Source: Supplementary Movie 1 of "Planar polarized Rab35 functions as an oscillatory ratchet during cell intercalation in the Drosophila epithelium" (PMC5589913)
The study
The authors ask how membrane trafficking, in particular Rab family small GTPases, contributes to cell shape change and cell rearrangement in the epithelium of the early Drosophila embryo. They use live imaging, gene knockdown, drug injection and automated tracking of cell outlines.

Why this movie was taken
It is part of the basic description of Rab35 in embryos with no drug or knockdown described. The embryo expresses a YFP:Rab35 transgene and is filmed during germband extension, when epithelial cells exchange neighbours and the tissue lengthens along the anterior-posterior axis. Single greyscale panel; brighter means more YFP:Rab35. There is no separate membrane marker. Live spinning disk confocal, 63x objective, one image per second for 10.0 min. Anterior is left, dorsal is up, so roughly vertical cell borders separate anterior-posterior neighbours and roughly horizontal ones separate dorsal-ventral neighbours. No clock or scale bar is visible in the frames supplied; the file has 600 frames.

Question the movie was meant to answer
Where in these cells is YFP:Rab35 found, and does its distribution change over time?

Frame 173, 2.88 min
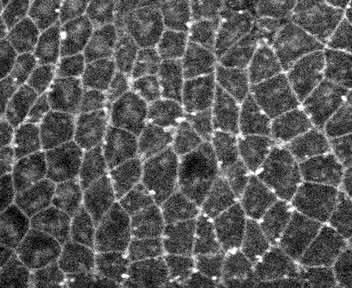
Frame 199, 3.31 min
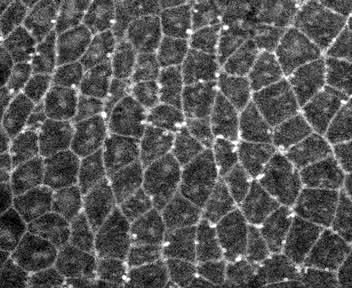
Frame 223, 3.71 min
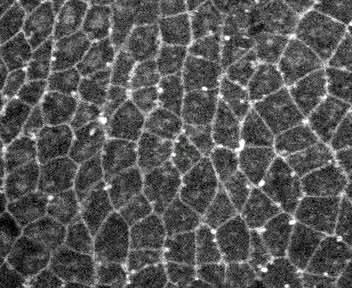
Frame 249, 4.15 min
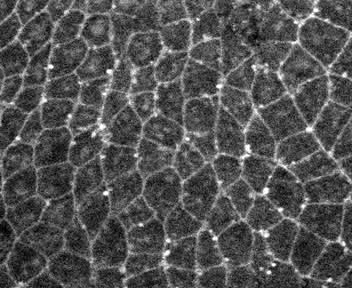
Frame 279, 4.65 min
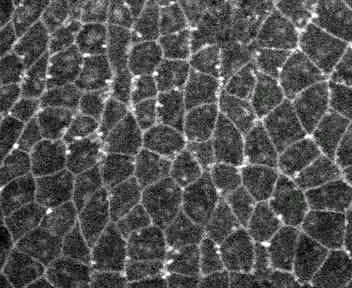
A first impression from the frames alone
The posterior-dorsal gap may be a second opening at a vertex that dipped and resealed minutes earlier. Seen in frames: a small dark, rough-edged spot appears among the posterior-dorsal cells from about 2.8 min, is clearest at 3.4 to 4.3 min, and is covered again by signal and outlines at about 4.9 to 5.7 min. A dark point opens again from about 6.5 min and becomes the large gap. When I follow the tissue's ventral drift through the sheets, the early spot lines up with the rosette-like vertex that later opens. The notes describe only the later opening. Inference: one multicellular vertex may be a repeated weak or inward-pulled point, where the surface dips, recovers, then yields as neighbours round up or a fold forms. The identity of the vertex between about 4.5 and 5 min is uncertain because outlines there are blurred.

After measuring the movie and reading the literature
Tissue cleft opens where a dip had resealed
In one fly embryo that is lengthening its body, one meeting point of several cells went dark for under a minute, looked normal for about two minutes, then went dark again and grew into a large cleft; two other dark points nearby closed without being the starting point, and whether the surface dipped or only the focus changed is untested.

First, what is missing: one embryo, one focal plane, no junction marker and no second suitable movie. Whether the surface dipped, the focus shifted or adhesion failed could not be tested.

Late in this movie the sheet parts on its posterior-dorsal side and a wide dark cleft opens. The first reader proposed that it opens at a cell meeting point that had already opened and closed. For the one cleft followed, the pixels support this, with corrections.

A horizontal border running from a bright landmark vertex ends at the dark spot at frame 241, at an ordinary vertex at frames 281-380, and at the new opening from about frame 400. The late gap tracked backward lands 7 px from the early spot, a fifth of a cell; tracked forward, it misses by about 11 px. Among 4,678 tracked points 14 went dark, bright and dark again, and 12 sit at this vertex. Brightness there was 0.34 of the frame median at frame 246, above 1.2 for most of frames 282-378, and 0.23 at frame 450.

Correction one: before about frame 222 the dark strip lay 10-15 px further dorsal, so only about 3.7-4.3 min is clearly this vertex. Correction two: another dark point opened and closed at frames 98-122, about 17 px ventral. So of three early dark positions in one narrow column, one became the starting point. That counts against a uniquely weak vertex and suits a line that darkens at several points; the cleft later extends along that direction.

What is the darkness? Dots persist while outlines disappear and some borders look dark, as expected if the plane lies above the junctions in fluid between domed cells. But the dark-border signal is weak, and local blur was worst near frame 222, not at the darkest frame, and stayed high after closure. A focus change over an existing groove therefore remains a serious rival. Steady left and ventral contrast argues against whole-embryo tilt, and other tissue in the same image window later stayed bright, which argues against simple edge darkness. Cell rounding as the cause is inferred only.

The source paper does not discuss this in the passages read; Fig. 1, which shows this experiment, has no cleft. The nearest opened paper describes variable, quickly unfolding folds beside mitotic domains (PMC12527948). Others describe abrupt buckling (PMC12527943) and rare junction gaps in normal embryos (PMC11698047). What is left as new is one repeat at one vertex in one embryo: a new case of a known kind.

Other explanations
(a) A focus or curvature change over an existing shallow indentation gave the first episode: 28%. For: outlines blur locally and the blur is poorly timed with the dark episode; the site lay near the dorsal edge. Against: other tissue in the same image window (y15-45, x240-270) at frames 270-450 stayed at 0.73-0.93, versus 0.31-0.49 at frames 190-250 and 0.41 at frame 110; ventral contrast was steady.
(b) True adhesion gap at a rosette that reseals and later fails (first reader's weak vertex): 10%. For: multicellular vertex; wild-type embryos show a few AJ gaps at stages 7-8 (PMC11698047). Against: dark area broader than a vertex, and 2 of 3 early dark positions are elsewhere. Not tested: no junction marker.
(c) Different vertices: about 4% for frames 222-257. Against it: backward flow, landmark border and unbiased test. For it: the 11 px forward-flow miss. True for frames 98-122, probably true for frames 171-217.
(d) Bleaching, compression or display artefact: about 1%; normalised, local, lasting tens of frames, reversible.
(e) Whole-embryo tilt as sole cause: about 2%; left and ventral contrast did not fall at the first episode.

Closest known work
Nearest: PMC12527948 (opened, passages read). Ectopic folds in btd/eve mutants form between or beside mitotic domains, need germband extension, vary in position, and fold and unfold faster than the cephalic furrow; its Table 2 also lists small ectopic folds in wild type. Same: cleft beside large rounding cells during germband extension, and reversible folds. Differs: head-trunk boundary. Left as new: only that one vertex was dark, closed, and was then the starting point of the lasting cleft, in one embryo.
PMC12527943 (opened, passages read): head-trunk buckling begins abruptly with variable DV starting point; dorsal folds named as transient folds.
PMC11698047 (opened, passages read): very few AJ gaps in wild type at stages 7-8, many in Canoe RA1 mutants at AP borders and rosette centres. Differs: fixed tissue, no re-opening.
PMC5964650 (opened, passages read): parasegment grooves are transient but form about 2 h later.
PMC8896829 (abstract in search only, not opened): mesoderm folding relaxes if myosin is inhibited early.

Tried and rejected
Different-vertex hypothesis: rejected for frames 222-257, kept for frames 98-122 and probably 171-217.
Tilt as sole cause: rejected.
Fixed image-edge darkness: rejected by the fixed-window control.
The single weak vertex reading: weakened, 2 of 3 early spots are elsewhere.
Local blur as evidence for a dip: dropped, because ring contrast does not track the dark episode.
Hand-placed path: circular alone (first script failed in a check, rerun), so the tracked-point test carries the claim.
Not run: z-stacks, junction marker, fluid dye, other embryos, and a check by eye of the other late dark clusters in a check.
Replication in Movies 2 and 3: fields unsuitable.

